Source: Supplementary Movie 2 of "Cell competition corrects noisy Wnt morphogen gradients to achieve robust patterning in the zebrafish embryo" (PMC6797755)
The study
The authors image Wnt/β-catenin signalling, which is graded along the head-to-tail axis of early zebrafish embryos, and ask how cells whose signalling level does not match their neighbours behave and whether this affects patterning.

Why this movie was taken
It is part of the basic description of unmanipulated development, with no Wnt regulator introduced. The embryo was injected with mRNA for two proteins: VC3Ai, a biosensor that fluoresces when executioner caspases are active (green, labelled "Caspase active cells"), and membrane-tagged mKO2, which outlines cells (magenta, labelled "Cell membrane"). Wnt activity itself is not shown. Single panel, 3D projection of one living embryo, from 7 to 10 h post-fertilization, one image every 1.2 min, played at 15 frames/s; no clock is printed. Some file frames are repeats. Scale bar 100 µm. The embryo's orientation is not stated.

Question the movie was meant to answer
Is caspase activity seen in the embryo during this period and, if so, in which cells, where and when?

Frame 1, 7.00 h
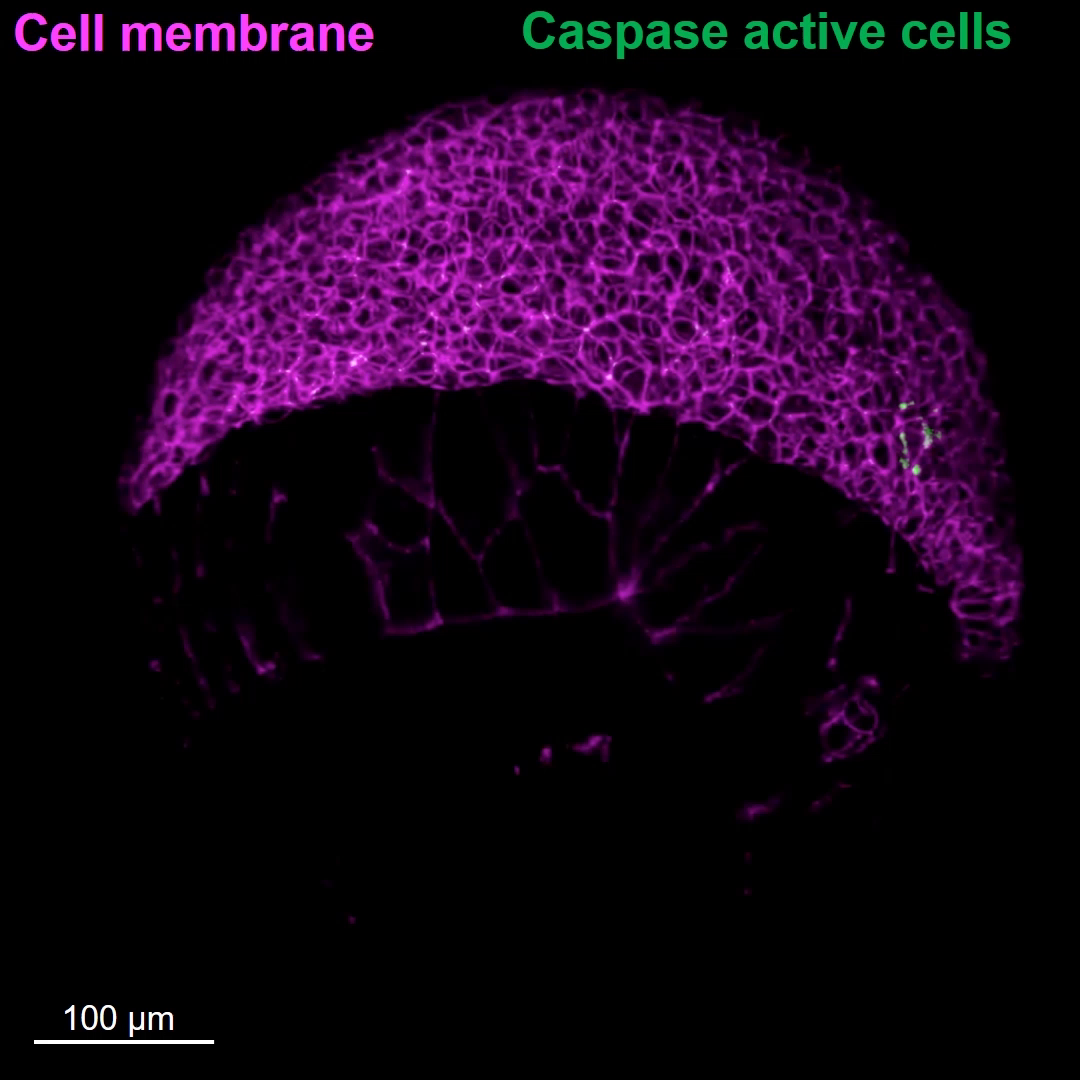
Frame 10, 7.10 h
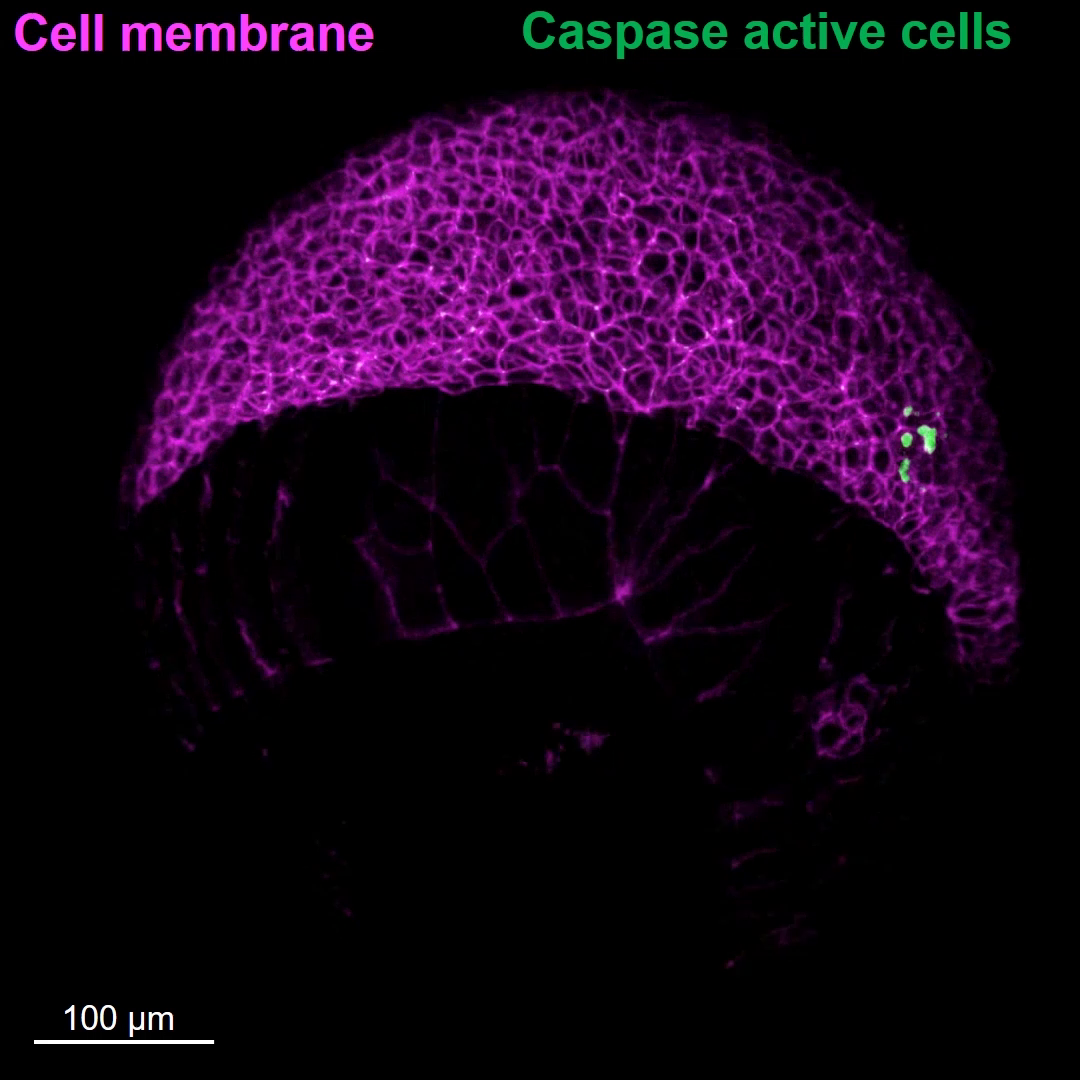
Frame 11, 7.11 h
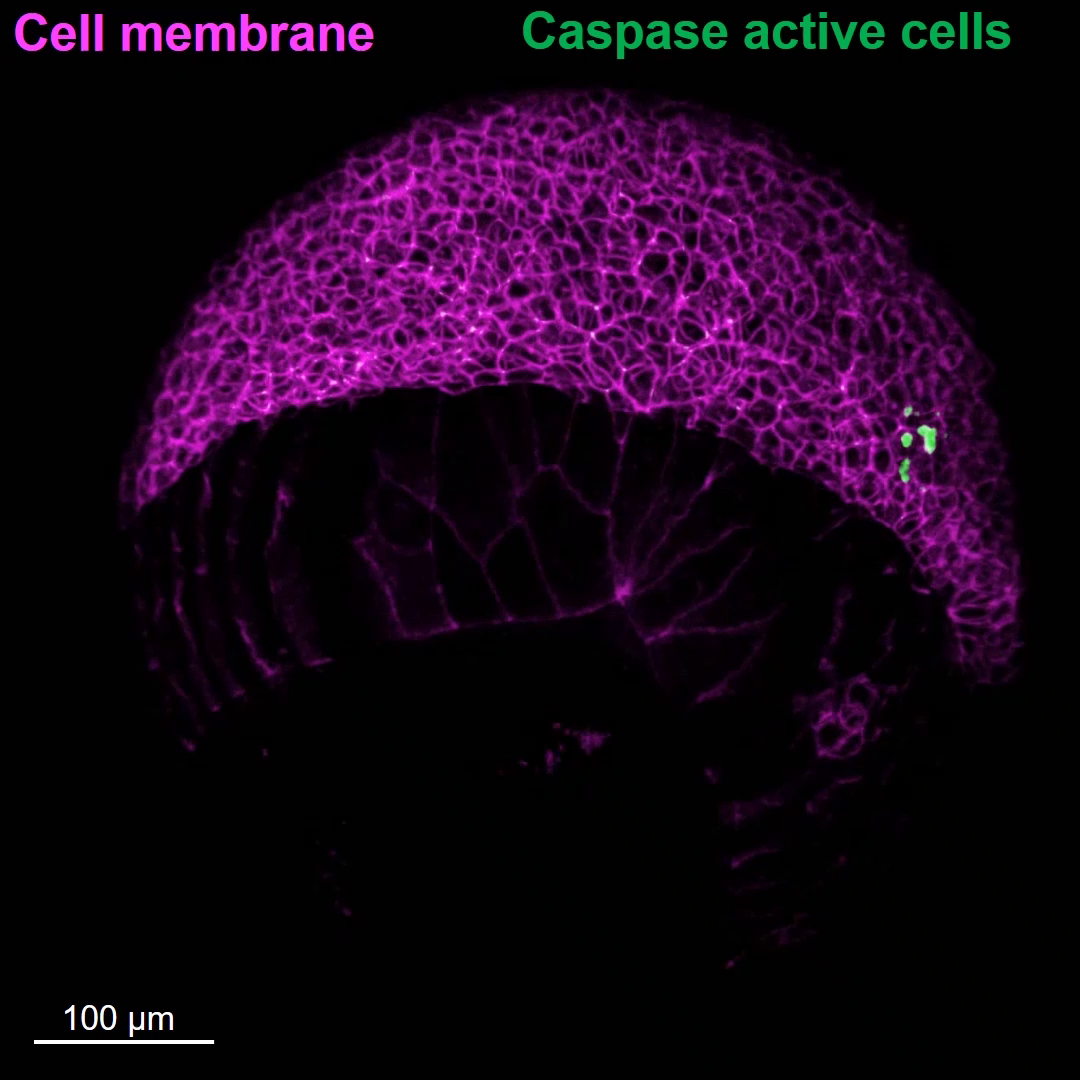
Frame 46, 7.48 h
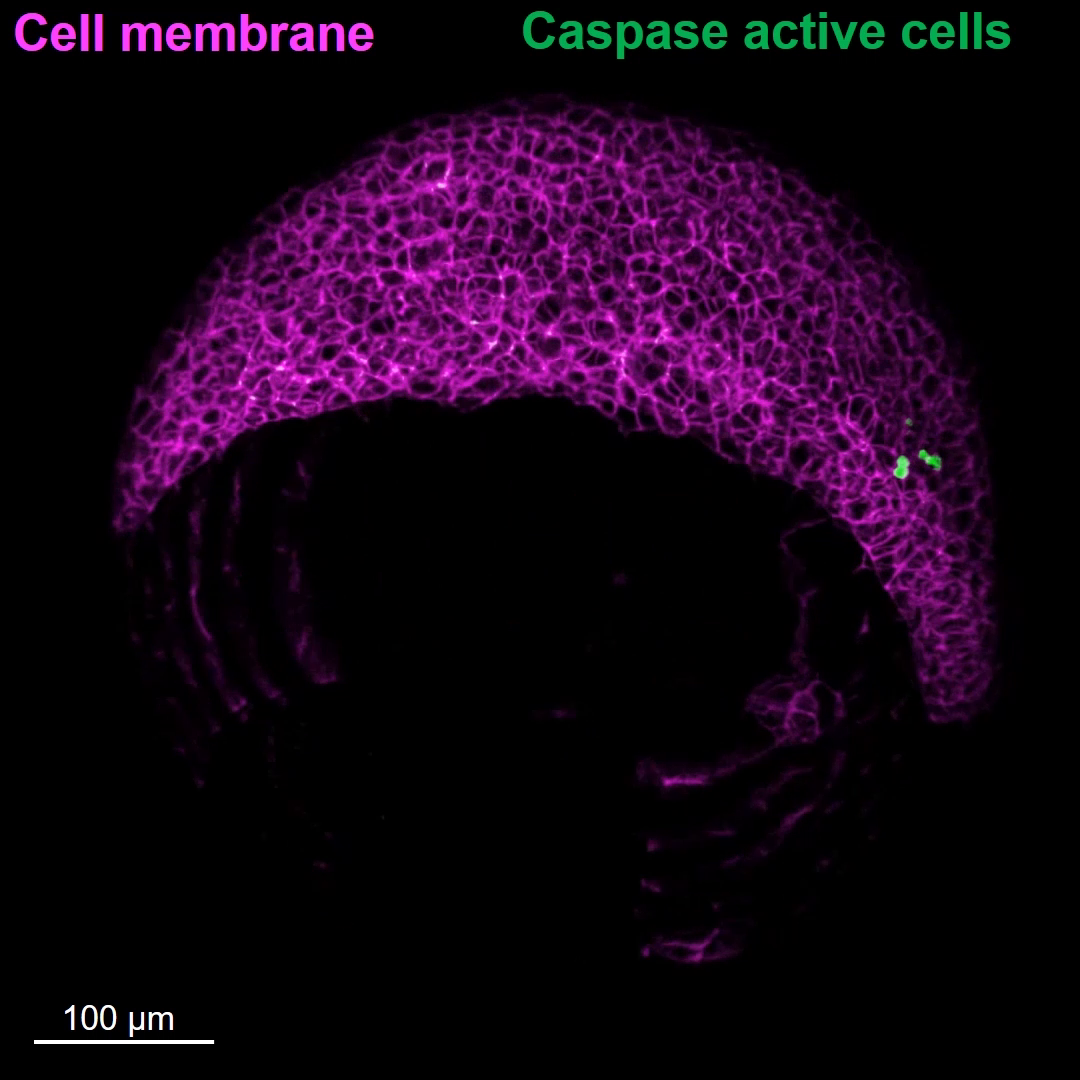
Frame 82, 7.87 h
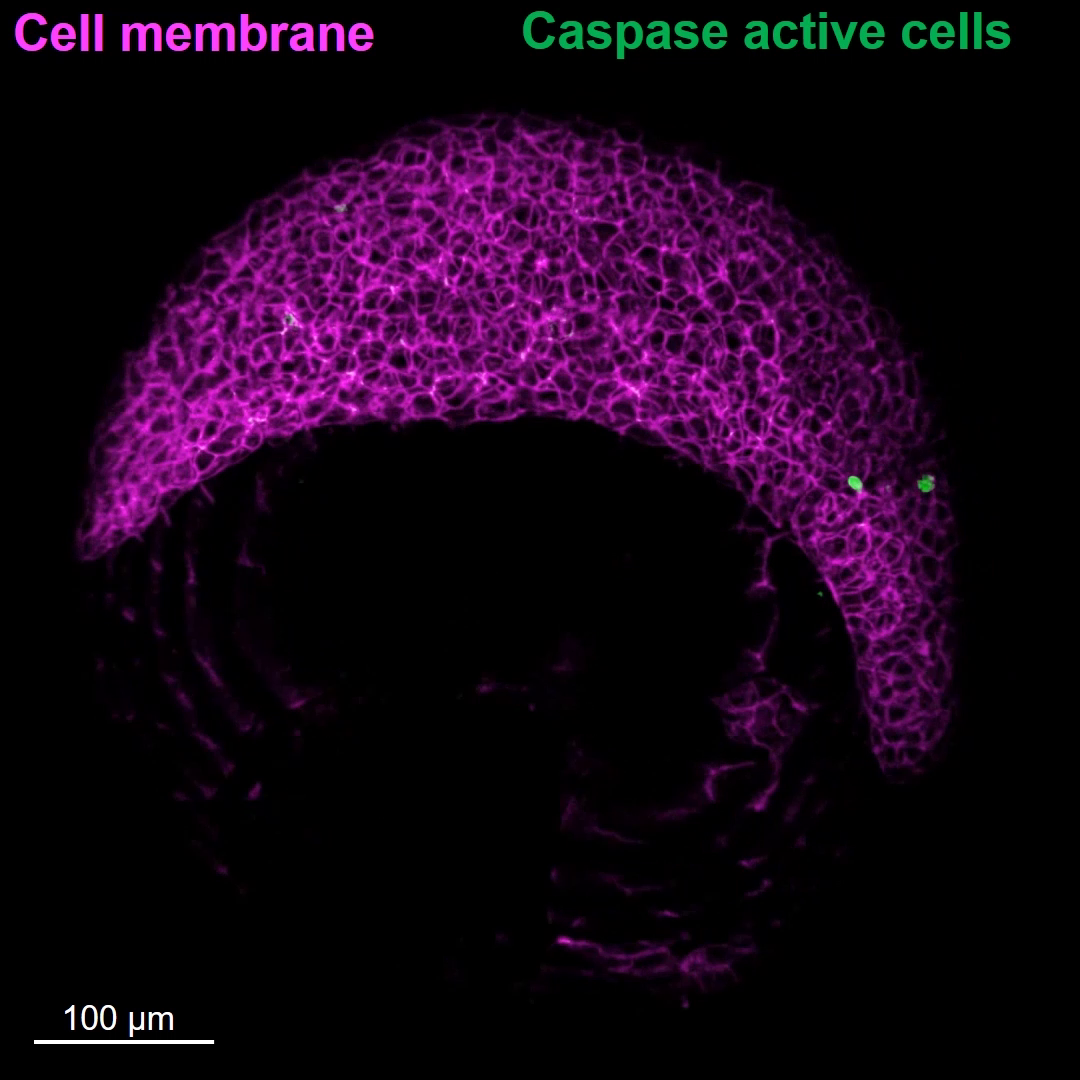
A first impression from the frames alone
The enveloping-layer edge may close by a local seam rather than uniform narrowing. Seen: at 7.00-7.11 h several borders already fan out from one bright point beside broad-edged cells. At 8.20-8.71 h the fan becomes a line running back from the edge, with cells tapering onto it from both sides, and a membrane club occupies this place from about 8.89 h. Neighbouring cells still have broad edges. Known: some marginal cells narrow and leave the edge during epiboly. Inference: constriction is strongly local, making a cleft or zipper-like seam before the opening is small. Folding or oblique viewing could contribute.

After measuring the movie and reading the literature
Fish embryo's outer skin closes by a cleft
In this one zebrafish embryo the edge of the outer cell sheet did not shrink evenly around the yolk: at one of three pulled-in points a notch formed, its two sides drew together, and a line of cell borders was left running back from the edge.

What could not be tested comes first. There is one embryo. Most of the enveloping layer (EVL, the embryo's thin outer epithelium) is out of view in frames 12-100, so no cell was followed leaving the edge. There is no depth data, myosin marker or dorsal marker. The cause is therefore open.

The EVL spreads over the yolk and must shorten its edge to close. The first reader proposed that the shortening here is local and makes a seam. The local part is seen. At 7.00-7.11 h borders converge on one point while nearby edges remain about 31-44 µm long. The edge bends to 118° there, against 173-179° at four of four other vertices. Border counts alone do not single it out, as the next vertex also has 3-4.

The bright point is trackable to about 7.9 h but faint from frame 82. It probably, not certainly, becomes the tissue-side end of a line 69-78 µm long at 8.1 h. From frames 130 to 180 two facing edges approach at fixed stations, from 21 to 11 µm and, nearer the mouth, from 24 to 6 µm. Cells end on the line behind them from both sides. Two results speak against a clean zipper. Farther in, two edges become one abruptly between frames 138 and 140, and at another station their separation stays flat late while bright membrane fills the space. The club is thus better read as a filled pocket. It begins as a ruffled patch inside the notch and may contain yolk membrane, known to be convoluted ahead of the edge.

In three of three intervals when nearby borders vanish, the focus or club stays bright. With only 12 slices, the simplest inference is that it is recessed. Folding is then part of the cleft rather than an alternative.

Only one of three visible foci formed a slot and line. The nearest possible forerunner cluster is over 100 µm away, so that link is unproven. The embryo may be unusual: it was injected and mounted in agarose, and its EVL runs 79-129 µm ahead of its deep cells at 7 h. No other movie shows this edge.

The source paper does not discuss it in what I read. The nearest opened paper, PMC8034978, reports wild-type marginal rosettes resolving in about 22 min, and mutant ones lasting up to 2 h and buckling the edge. What is left as new is approaching flanks and a radial line in one embryo without a designed EVL defect. I rate it a real observation and a new case of a known kind.

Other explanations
1. Oblique view or projection only (0.1). For: the embryo turns, and foreshortening changes angles. Against: tilting a smooth round edge gives no single 118° corner beside four vertices at 173-179°, and two facing edges approach at fixed stations.
2. Fold or pleat of the sheet into an indented yolk, without special constriction (0.35; overlaps the best explanation). For: focus and club behave as if recessed, three foci look pleat-like, and the late separation stays flat. Against: borders taper onto one point already at 7.00 h.
3. Injection, agarose mounting or an unhealthy embryo as the reason it is so marked (0.45). For: mounting and injection; the EVL edge is 79-129 µm ahead of the deep cells at 7.0 h. Against: no tear or leak seen.
4. Forerunner-cell attachments pulling the edge (0.1). For: constricted contacts at the dorsal edge are known. Against: nearest visible cluster >100 µm away; other foci exist.
5. Only the short-lived wild-type rosette (0.2). For: same form. Against: about 1.6 h from 7.0 h to the slot at ~8.6 h, versus ~22 min; but continuity through f82-100 is only probable, so successive rosettes at one site remain possible.

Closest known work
PMC8034978 (opened; nearest). Same: in wild type, 3-4 marginal EVL cells share one vertex with the yolk and resolve in ~22 min as cells leave the edge; in MZrab25b mutants rosettes last up to 2 h and the edge buckles animally. Left as new: in one embryo without a designed EVL perturbation, a buckle with two facing edges that approach each other, and a radial line tens of µm long behind it. The passages read do not describe that; its figures and videos were not seen, so it could be visible there.
PMC7645651 (opened). Same: Tribolium edge cells evicted one by one by an uneven cable. Differs: insect, exits all round the window.
PMC8460252 (opened). Same: constricted apical contacts of forerunner cells at the dorsal EVL edge. Differs: delamination and dragging.
PMC13139408 (opened). Model with uniform edge force and cells leaving the edge.
PMC8585776 (opened). Convoluted yolk membrane ahead of the EVL edge is removed by endocytosis; relevant to the club.
Köppen et al. 2006 (marginal cells shortening and leaving) was known only through PMC8034978; search 25 did not return it.

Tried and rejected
Frame repeats or splices as cause: rejected. Fixed dimming or black level as the reason the club stands out: does not fit f1-14 and the effect recurs in 3 of 3 intervals. Arc counts as proof of a unique focus: failed, the neighbouring vertex scores 3-4 as well. Gradual sealing at every station: not shown; abrupt at d=60, flat late at d=30. Single forerunner-linked site: unproven, two other foci. Repeat in other movies: not testable. Per-cell edge exits through f12-100: not possible. Searches 24-26 and 36 returned no report of an EVL seam.

